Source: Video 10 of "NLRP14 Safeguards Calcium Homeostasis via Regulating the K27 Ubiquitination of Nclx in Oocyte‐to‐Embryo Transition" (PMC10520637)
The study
The authors use knockout mice to study how proteins stored in the egg, including NLRP14 and its binding partner UHRF1, act in oocyte activation and early development.

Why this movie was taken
It records cytoplasmic calcium in oocytes from females with oocyte-specific Uhrf1 deletion (Uhrf1 flox/Δ; Stra8-GFP:Cre, listed as Uhrf1-sko #1); control oocytes are in a separate movie. Ovulated metaphase-II oocytes are activated without sperm (parthenogenetic activation) in calcium-free CZB medium with 10 mM SrCl2. Green is a calcium-sensitive dye, Fluo-4 AM or Fluo-8 AM (which one is not stated for this movie), brighter when calcium is higher. Time-lapse confocal imaging, single panel, ten round oocytes in the first frame. The printed clock, read as h:mm:ss, runs from 0:00:00 to 2:36:03. No scale bar is visible. The movie was identified from its caption number and the supplementary list.

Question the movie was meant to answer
How does cytoplasmic calcium behave over time in oocytes lacking UHRF1 during activation, and does it differ between oocytes?

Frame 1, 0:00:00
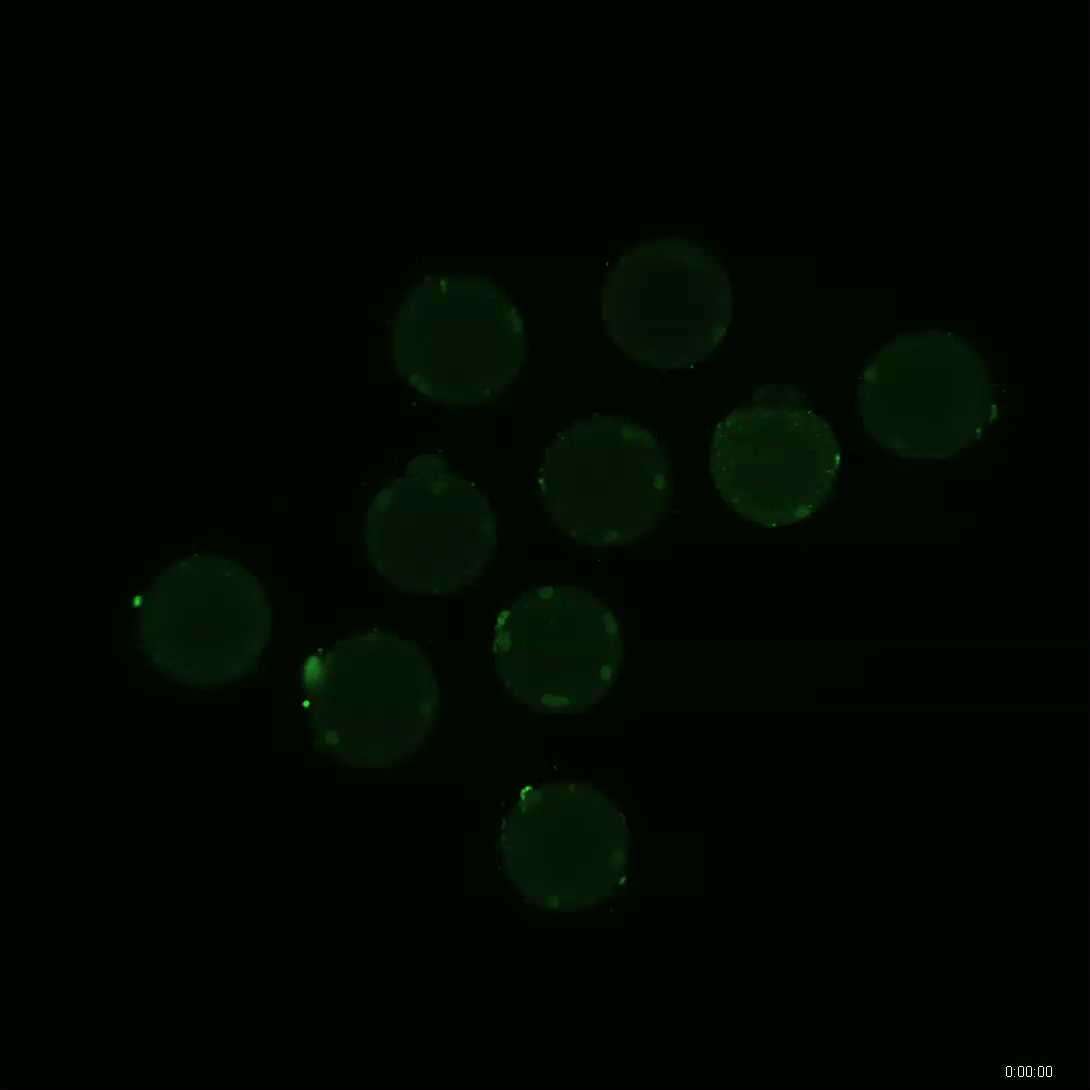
These ten cells are ovulated mouse eggs lacking UHRF1, arrested at metaphase II until a calcium signal releases them. At fertilization, sperm PLCζ generates IP3, which opens IP3 receptors on the endoplasmic reticulum. The resulting repeated calcium spikes drive cortical granule exocytosis and, through CaMKII and cyclin B destruction, exit from meiosis. Strontium bypasses the sperm: in other mouse eggs it enters through TRPV3 channels and makes IP3 receptors discharge the stores rhythmically (PMC7846092). Between spikes, SERCA refills the stores, while mitochondria and membrane pumps help clear the cytosol. Without external calcium, each egg depends largely on its own stores, so the movie tests whether release and clearance still work without UHRF1. Fluo dyes also respond to strontium, so the signal is not purely calcium.

At time zero the eggs appear to be at rest: cytoplasmic dye signal is uniformly low and none is mid-spike. One egg, the central egg's right-hand neighbour, is somewhat brighter and speckled, which could mean uneven dye loading or higher resting calcium. The bright cortical patches are probably dye trapped in compartments or adhering material rather than local release. Three eggs carry small bodies that are probably first polar bodies: dim ones on the speckled egg and on the central egg's left-hand neighbour, and a bright one on the lower-left egg.

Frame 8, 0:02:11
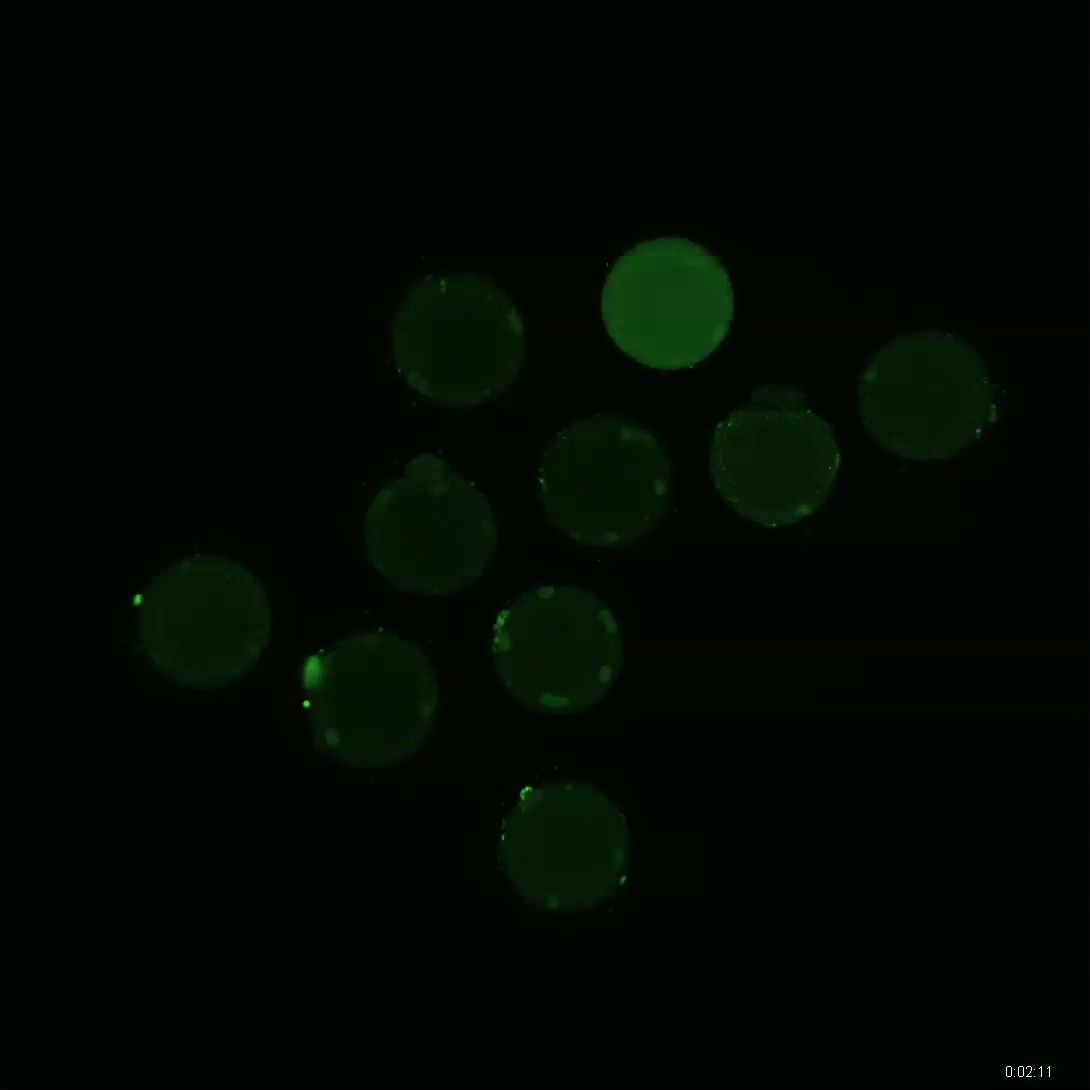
One egg has fired its first strontium-triggered transient while the other nine remain near rest. It was at baseline at 0:01:34, but by 0:02:11 dye signal is high throughout its cytoplasm. An abrupt, cell-wide rise fits regenerative release: probably, strontium-sensitized IP3 receptors discharge the endoplasmic reticulum, and released calcium recruits neighbouring receptors until the whole egg responds. In other mouse eggs such waves cross the cell within seconds, too fast to resolve here. Slow strontium entry alone is less likely, although strontium may add to the signal.

At least this egg can therefore release calcium without UHRF1. All share the same medium, so the timing probably reflects each egg's strontium influx, store filling or receptor sensitivity. The responder was among the dimmest at the start, so resting brightness did not predict which fired first; the speckled egg's extra signal gave it no head start. A return to baseline would argue for a true transient rather than membrane damage.

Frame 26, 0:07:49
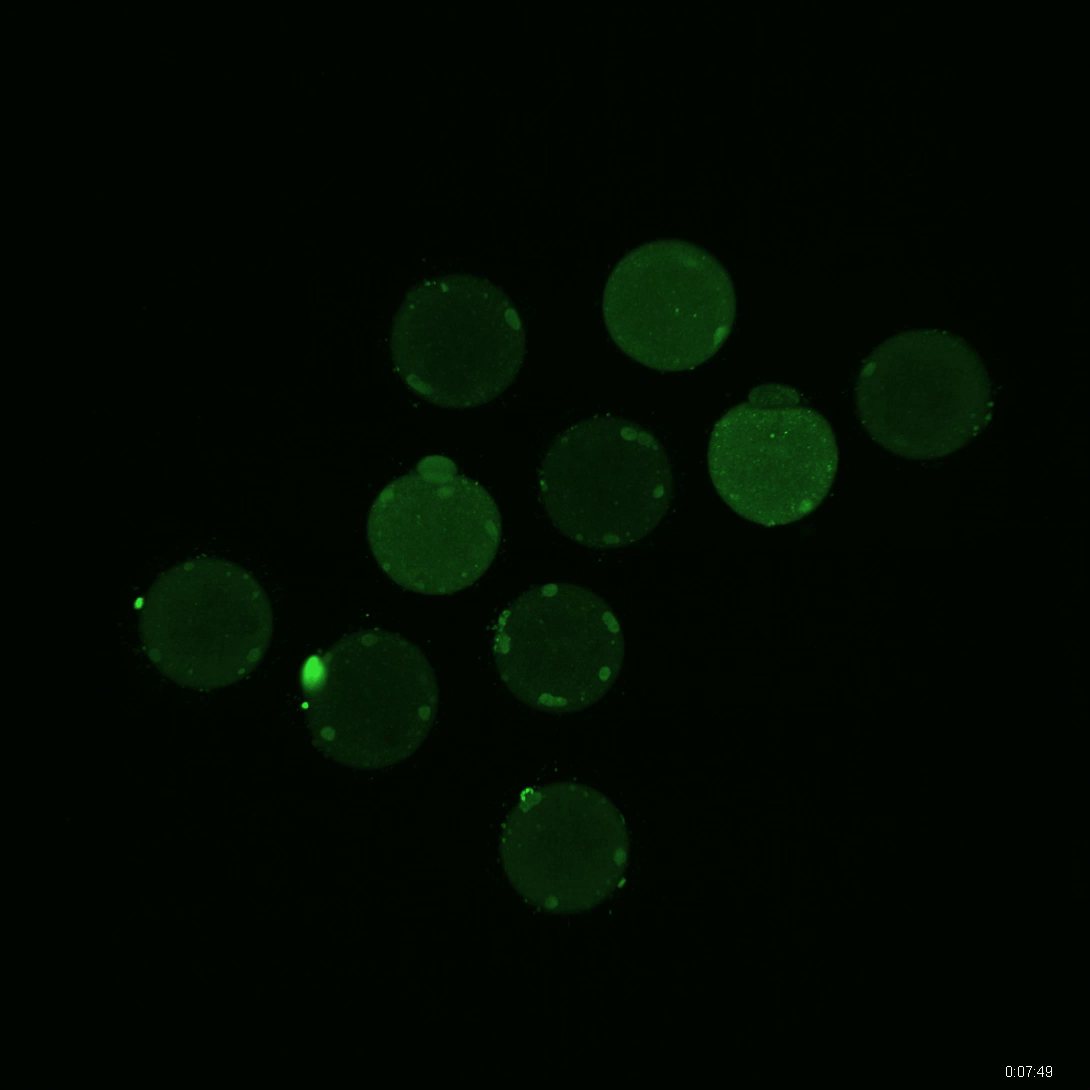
Two more eggs have discharged their stores, so three of ten have now responded, one after another rather than together. The first egg with a polar body was at rest at 0:02:11 and bright throughout by 0:03:08; the speckled egg rose between 0:04:04 and 0:05:00. The other seven stay near rest, so the trigger threshold appears to be reached egg by egg.

Clearance is much slower than release. The first two eggs lose much of their peak signal within a minute or two, then hold a dimmer plateau; the speckled egg remains high. None is back at baseline. The partial fall argues against simple dye leakage or lysis. Long first transients are usual with strontium in other work, so the plateau alone is not evidence of a UHRF1 defect; probably continuing release and strontium entry balance SERCA uptake.

The second egg's polar body stayed dim during its egg's peak and brightened later, consistent with a separate cytoplasm, although a focus shift could contribute.

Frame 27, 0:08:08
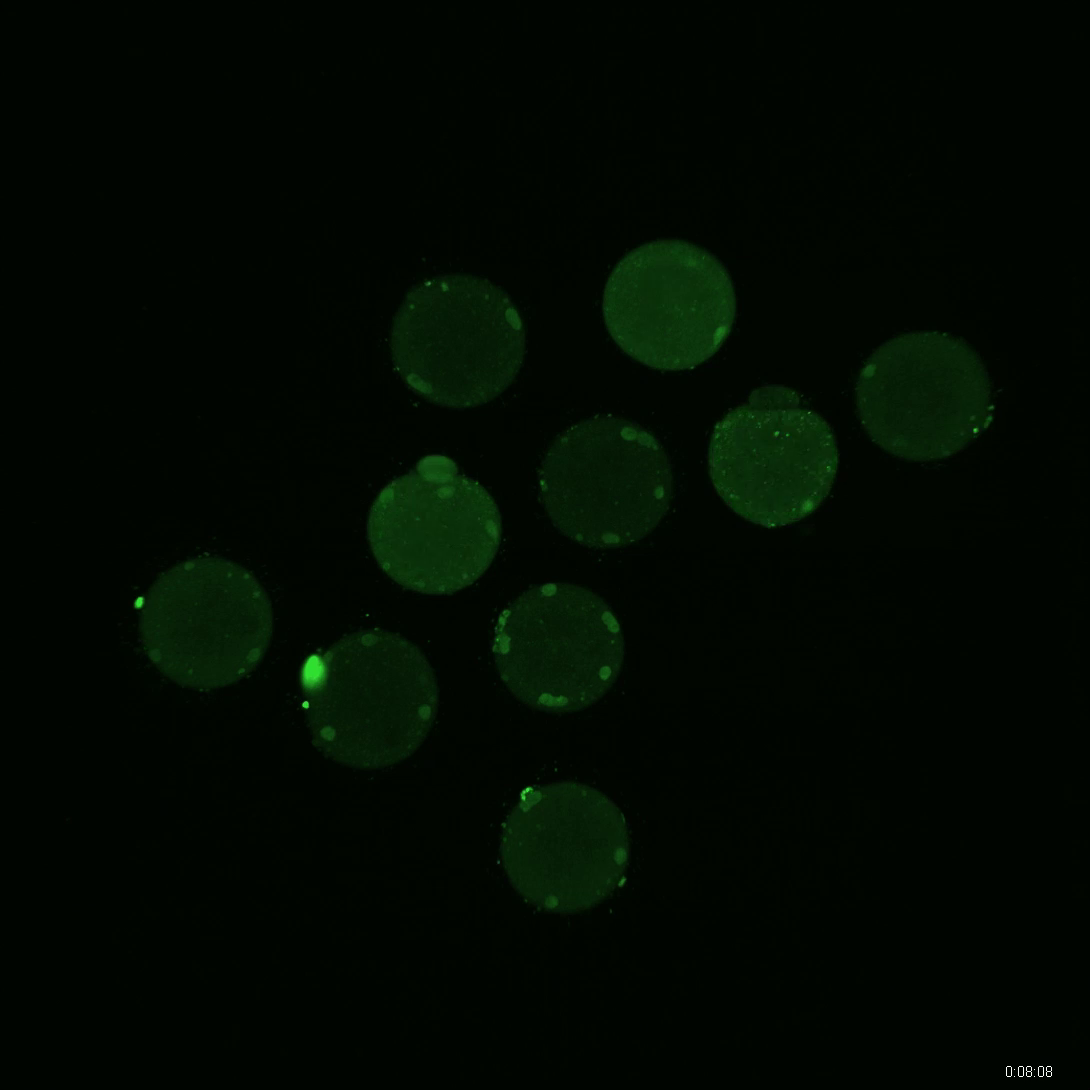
The speckled egg has abruptly begun to end its transient: within 19 seconds its cytoplasmic dye signal covers about two-thirds of the drop to its new resting level, while the first two responders stay on their plateaus. Its bright specks remain in place as the diffuse signal drops, which argues against lysis or a focus shift and fits specks of compartmentalized dye that do not follow cytosolic calcium.

So sharp a fall suggests that release itself switched off, probably as IP3 receptors closed or the stores ran low, leaving SERCA, with plasma membrane pumps and mitochondria, to clear the cytosol. This refines my earlier point about slow clearance: in this egg removal is fast once release stops, so its prolonged elevation probably reflected continuing release rather than weak pumps. Clearance therefore can work without UHRF1.

This egg was the last of the three to fire but the first to recover, after about three and a half minutes, so transient duration also varies between eggs. The other seven remain near rest.

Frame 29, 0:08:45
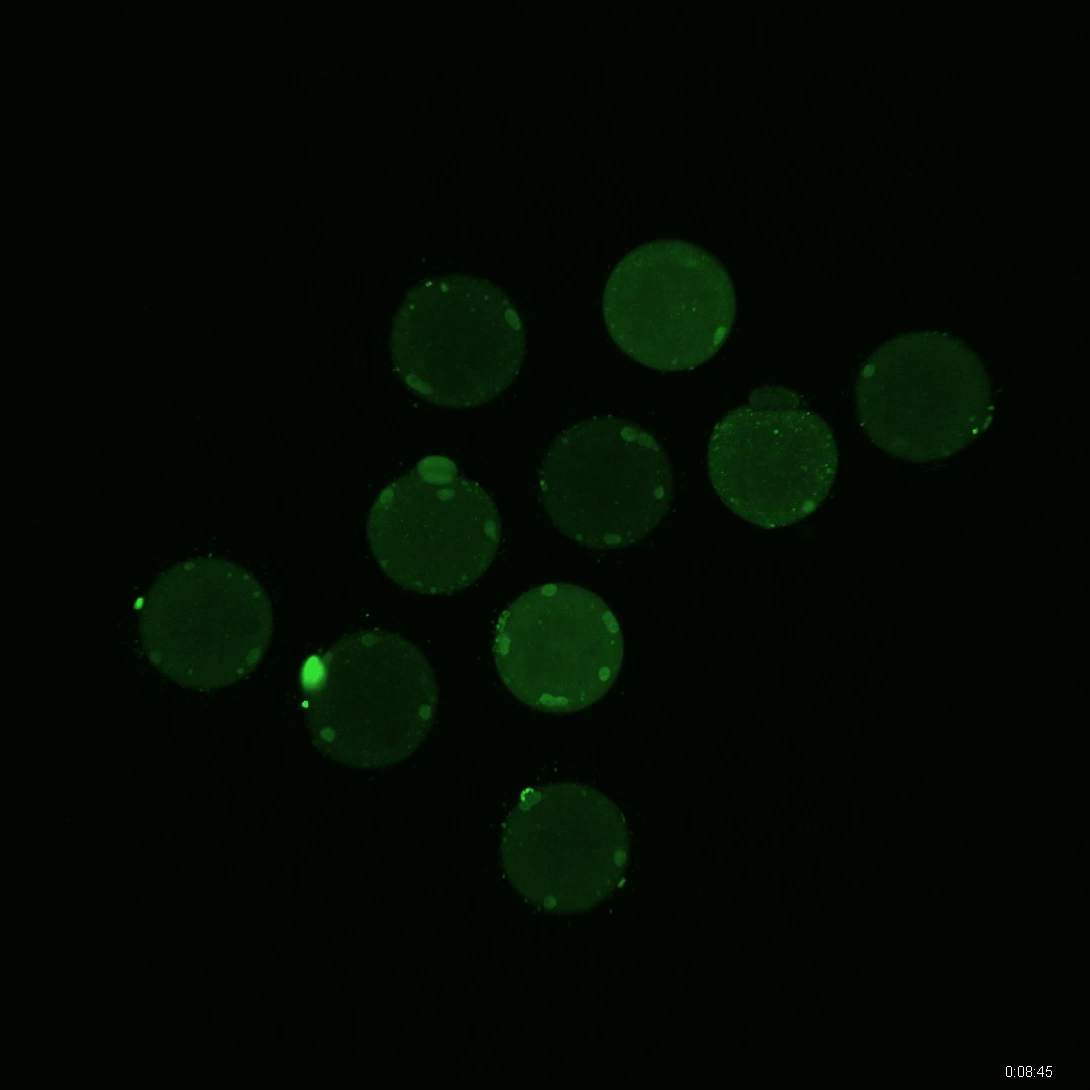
A fourth egg, the one with the many bright cortical patches, has discharged its stores while the second responder is ending its transient. The new responder rises from near rest to high signal throughout its cytoplasm within 37 seconds, again fitting regenerative IP3-receptor release. Its neighbours do not rise with it, so each egg still appears to reach threshold on its own; six have yet to respond.

The second responder, after five to six and a half minutes of elevated calcium, drops from its plateau to near rest. This repeats the speckled egg's pattern, with a long plateau and then a quick fall, and supports the idea that release shuts off and SERCA and other pumps then clear the cytosol. Its polar body stays bright, supporting separate calcium handling and weakening the focus-shift explanation.

The first responder remains elevated after at least six and a half minutes, so first-transient duration differs clearly between these UHRF1-lacking eggs.

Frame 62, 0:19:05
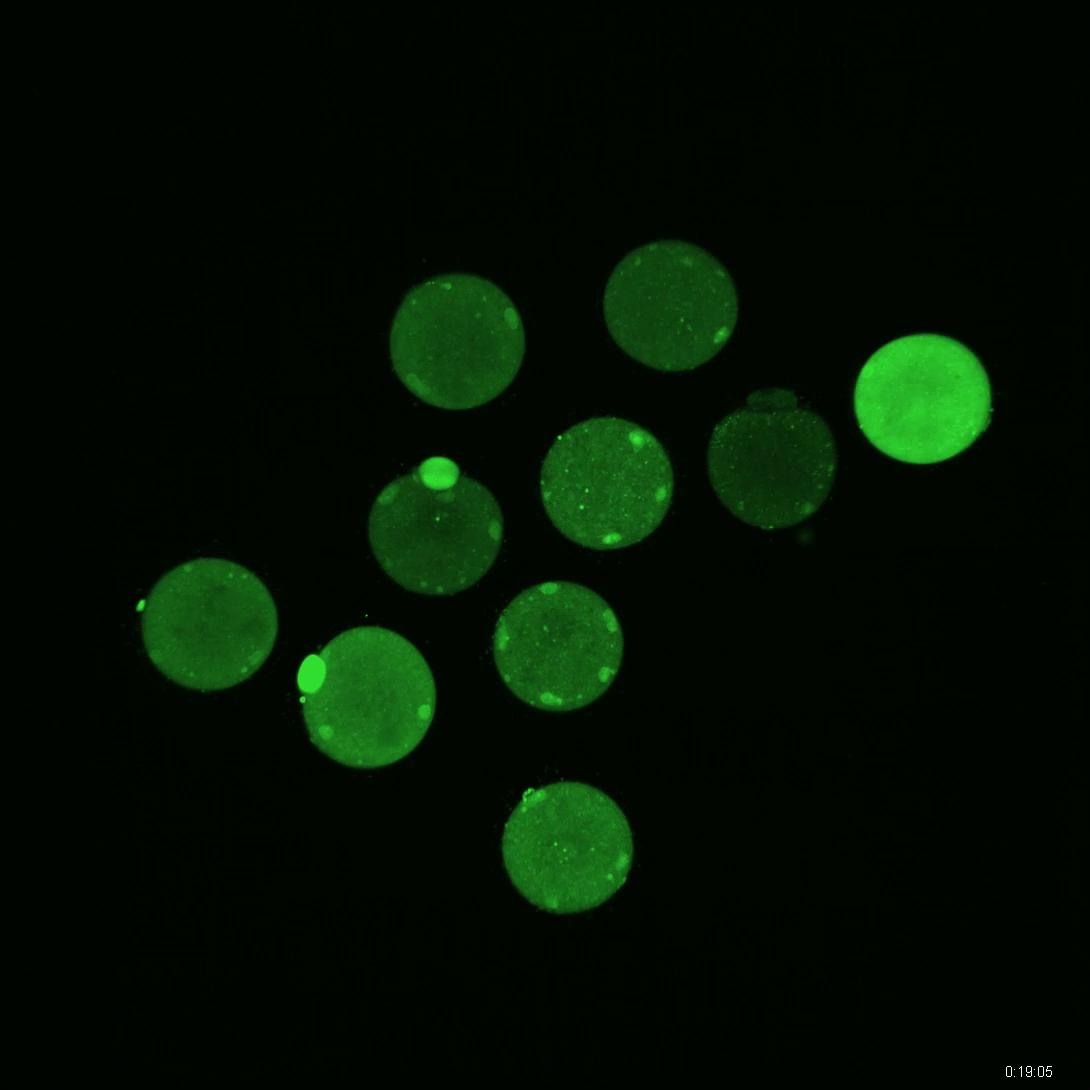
All ten UHRF1-lacking eggs have now fired, and five have fired again, so their stores can reload and discharge repeatedly. The first responder's opening transient ends after about seven and a half minutes, and it refires at 0:11:34 and 0:17:31. The second responder refires at 0:11:34 and 0:18:08, the speckled egg at 0:12:12, and the leftmost and many-patched eggs at 0:17:12. In calcium-free medium this recovery suggests that SERCA recaptures released calcium, probably with incoming strontium, until sensitized IP3 receptors reopen. It also answers the membrane-damage concern for these eggs.

Rhythms differ widely. The central and lowest eggs fire near 0:10:00 and the top-left at 0:12:31, and all three stay continuously raised; the lower-left joins them at 0:16:16. The last egg to fire, the rightmost at 0:19:05, is the brightest, so delay does not mean weak release; fuller stores, strontium or dye loading could contribute. Resting signal creeps upward even before an egg fires, probably from strontium entry or continuing dye loading. UHRF1 is therefore not strictly required for oscillation, but whether the rhythm is normal needs the controls.

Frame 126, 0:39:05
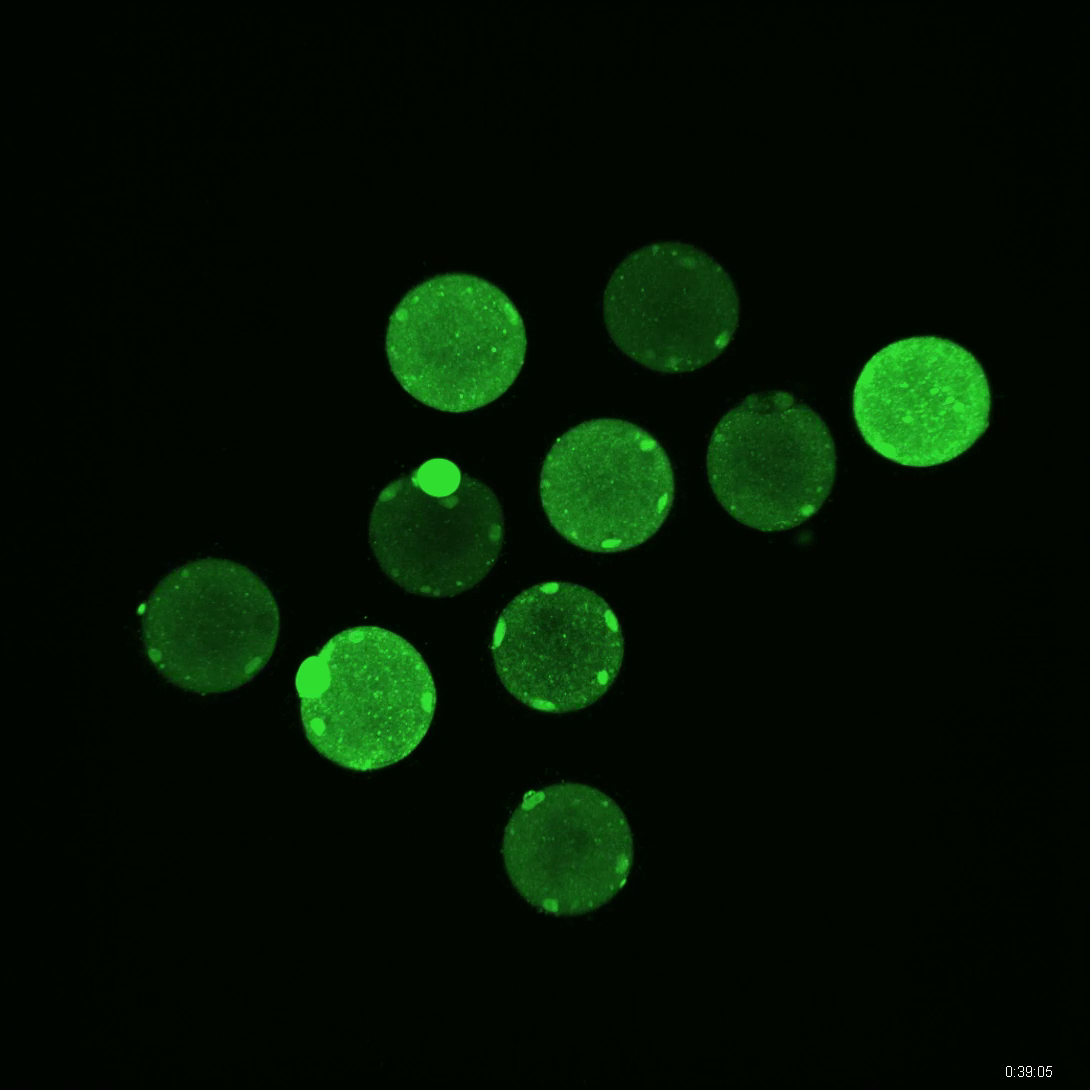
Most of these UHRF1-lacking eggs keep cycling between store release and refilling. The top-right egg fires about every five to six minutes, the leftmost and speckled eggs about every seven and a half, and the second responder every eight. Each transient lasts roughly two and a half to four minutes. The lowest egg ends its 13-minute first transient at 0:23:09 and the central egg its 19-minute one at 0:29:05, and both then cycle too. Probably SERCA recapture and strontium entry together sustain this in calcium-free medium.

By contrast, the rightmost egg and the lower-left egg with a polar body stay raised without a dip, still in their first transients, and the top-left egg is in a second long one. They may be releasing persistently or clearing poorly. In eggs with normal UHRF1, strontium can also hold calcium high for up to an hour before oscillations start (PMC7846092), so a long opening transient need not be a defect. Their cytoplasm turns increasingly granular, probably as dye accumulates in organelles, so rising brightness there is a less reliable measure of cytosolic calcium.

